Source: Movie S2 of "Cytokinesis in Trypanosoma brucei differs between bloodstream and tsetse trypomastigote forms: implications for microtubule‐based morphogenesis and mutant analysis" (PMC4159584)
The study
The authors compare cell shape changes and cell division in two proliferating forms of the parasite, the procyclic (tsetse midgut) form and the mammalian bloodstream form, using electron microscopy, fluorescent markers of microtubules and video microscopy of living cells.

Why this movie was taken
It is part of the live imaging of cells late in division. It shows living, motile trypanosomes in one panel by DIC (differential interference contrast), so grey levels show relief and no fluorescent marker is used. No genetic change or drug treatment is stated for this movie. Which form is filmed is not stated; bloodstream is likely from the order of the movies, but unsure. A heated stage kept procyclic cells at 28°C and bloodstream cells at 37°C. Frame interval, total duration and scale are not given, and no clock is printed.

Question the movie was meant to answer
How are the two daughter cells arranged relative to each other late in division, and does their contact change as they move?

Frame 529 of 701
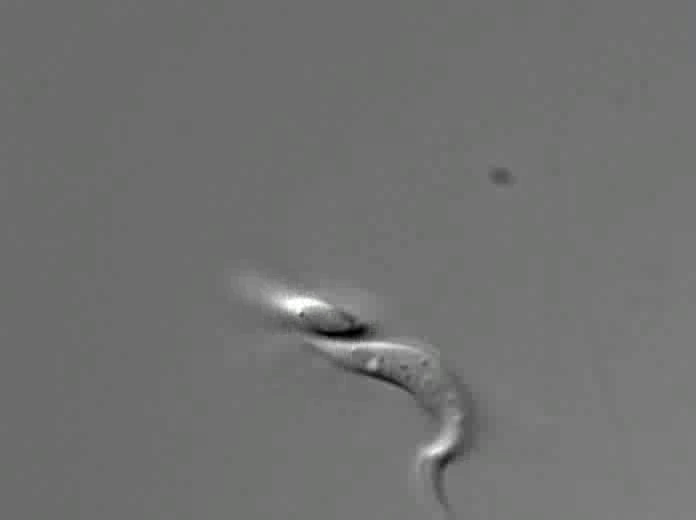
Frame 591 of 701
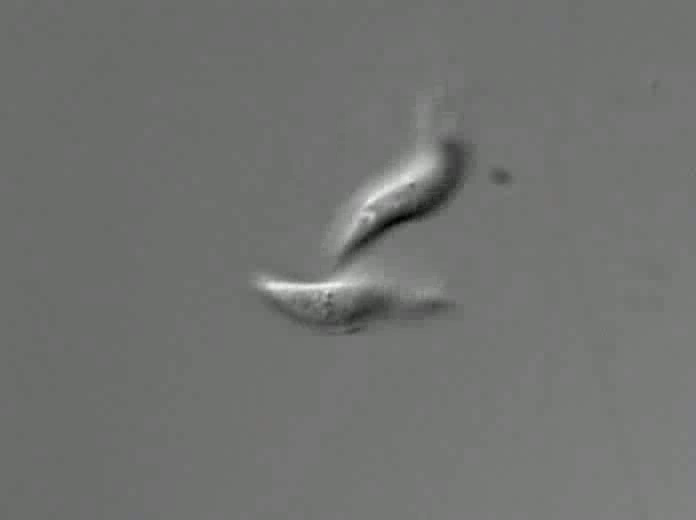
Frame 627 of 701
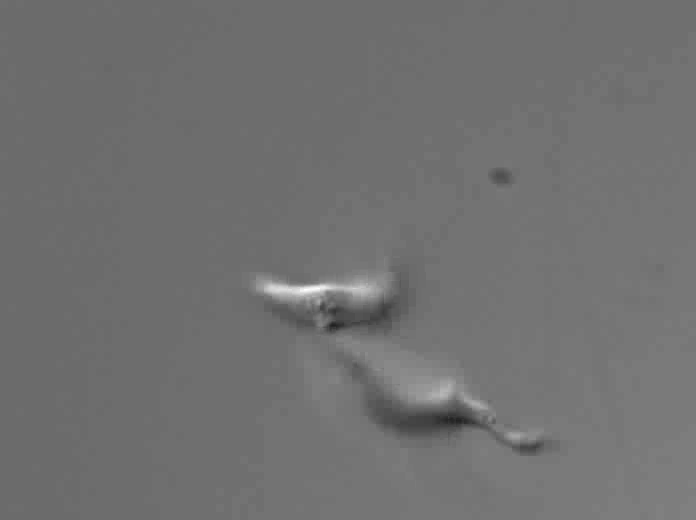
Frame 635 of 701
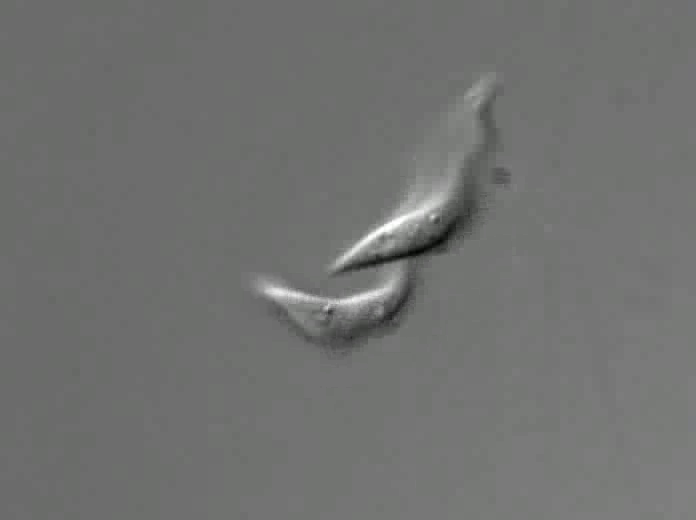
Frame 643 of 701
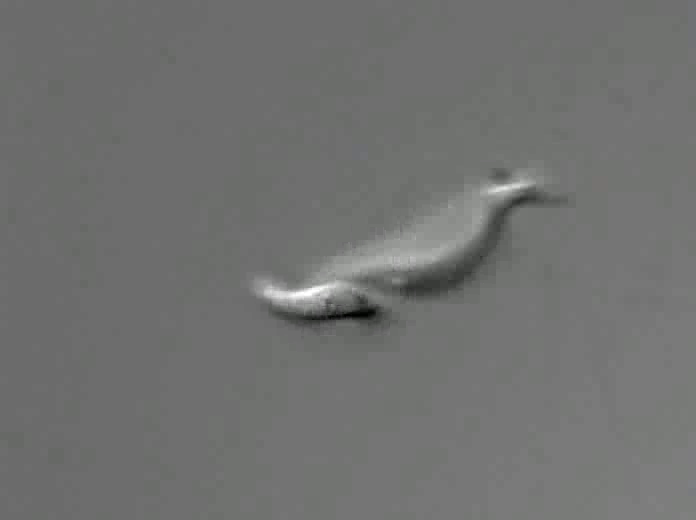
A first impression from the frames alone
The partner's range of movement widens abruptly late in the movie. Seen: after an early crossing (before frame 41), the partner stays on one side of the sister in the sampled frames up to 529. It then goes round her posterior end (541-581), lies on her other side (591), returns (601), and crosses again several times (635-663, 681). Inference: the restraint may have changed state by lengthening, thinning, slipping or being cut. Its insertion may instead have been repositioned when the sister rolled. A uniform slack tether would be expected to allow such crossings throughout, so the timing needs explaining. The early crossing shows that some freedom existed from the start.

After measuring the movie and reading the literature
Tethered daughter circles sister; cause of timing unknown
In one pair of nearly divided trypanosomes, one cell swings around the other in two active spells at the start and end of the film; because the early spell (236 degrees) is as wide as the late one (221 degrees), the film does not show that the thread joining them came loose, although a late stretch of the thread cannot be excluded.

Two things must be said first. The length of the thread joining the cells could not be measured late in the film, and a test of the sister's tilt as the trigger came out weak. The cause of the timing is therefore open.

Late in division the two trypanosomes are joined by a thread from the posterior of one (the partner) to the flank of the other (the sister), who stays almost in place. The first reader saw the partner's range widen after frame 529 and suspected a change in the thread.

The sequence of positions is real. The partner lies above the sister in 1-33, below in 35-535, goes round her posterior in 537-583, and then changes side three more times. Of five side changes, four are late and none falls in the middle 500 frames. This clustering has p=0.006 if the events are independent, but p=0.18 if the late bout counts as one.

The range is not newly wide. The first 70 frames span 236 degrees and the widest late window 221; the quiet middle spans 33-71. Frames 1-35 repeat the last part of the late loop. A thread pivoting on the sister's flank is visible in frames 3-9. After 595 the partner again keeps to narrow sectors. The film shows mobile, quiet and mobile spells rather than a single loosening.

What could set the late spell off? The sister swings at 529-549, a few frames before the partner leaves its earlier range. But sustained tilt precedes only two of the five side changes, her longest tilt bout (39-95) brought no crossing, and the tilt-speed correlation is weak (r=0.24, p=0.08). Her tilt may matter for this one loop; it does not explain the others.

One sign favours the reader. By eye, the gap between partner tip and sister looks larger at 545-549 than in earlier leftward excursions; automatic measurement failed because of halos and blur. Stretching of the thread stays possible, at about 0.2.

The other two movies have no fixed sister and cannot test this (0 of 2), although both show daughters changing between folded and end-to-end arrangements.

The source paper reports a strong bridge, frequent twisting, and possible relocation of the bridge, without kinematics. A trypanin paper says that daughters actively rotate relative to one another at this stage. What is left is a timing record of one pair showing known behaviour.

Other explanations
1. Bridge lengthened, stretched or thinned near 529. For: 4 of 5 crossings are late; larger gap by eye at 545-549. Against: 236 deg range and a long pivoting thread at the start; narrow sectors and flank contact again at 595-701; late thread not resolved. About 0.2.
2. Insertion slid towards the sister's posterior, as the paper suggests can happen. For: end-to-end look at 551-575. Against: contact near mid-body at 595 and 673; the point where the partner crosses y=345 moves towards her anterior after 595 (x 305-317 to 343-362), which a more oblique partner alone could give. About 0.1.
3. Chance timing of flips between two sides, any trigger absent. For: p=0.18 with the late bout as one event; 3 of 5 flips have no preceding sustained sister tilt. About 0.1 as a distinct cause; overlaps with the best explanation.
4. Bridge cut, cells merely touching. Against: partner stays at her flank to frame 701, whereas the S1 cells separate and leave. About 0.05.
5. Collision with the third cell at 353-355. Against: same sector for about 180 frames afterwards. Under 0.02.

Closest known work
Nearest: PMC1579245 (opened, passages). It states that wild-type cells actively rotate relative to one another at this final stage and that agitation rescues separation in paralysed mutants. Same behaviour; it has no tracked pair.
PMC4159584 (opened): same cells; strong bridge, twisting, possible relocation; no kinematics.
PMC8797261 (opened, passages): late cells 'need to be able to rotate to complete cytokinesis'; no bridge kinematics in those passages.
PMC9117871 (opened, passages): bridge to ventral side or posterior end of the new-flagellum daughter; no motion.
Left as new: only the angle and timing record of one pair (1 of 1), with active, quiet and active spells.

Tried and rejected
First side analyses used boxes about 40 px too low and gave spurious crossings; redone in a check. Posterior sharpness in 551-583 is contaminated by the partner's tip. Automatic tip distances include anterior fragments, and their reference point is invalid once the sister swings; automatic gaps follow halo edges. An earlier conclusion that tip reach was the same early and late was withdrawn after a check. Sister tilt as the general trigger was tested and not supported (2 of 5 events). Repeated frames and the third cell were rejected. Full tracking of the tip in the sister's frame was not achieved.

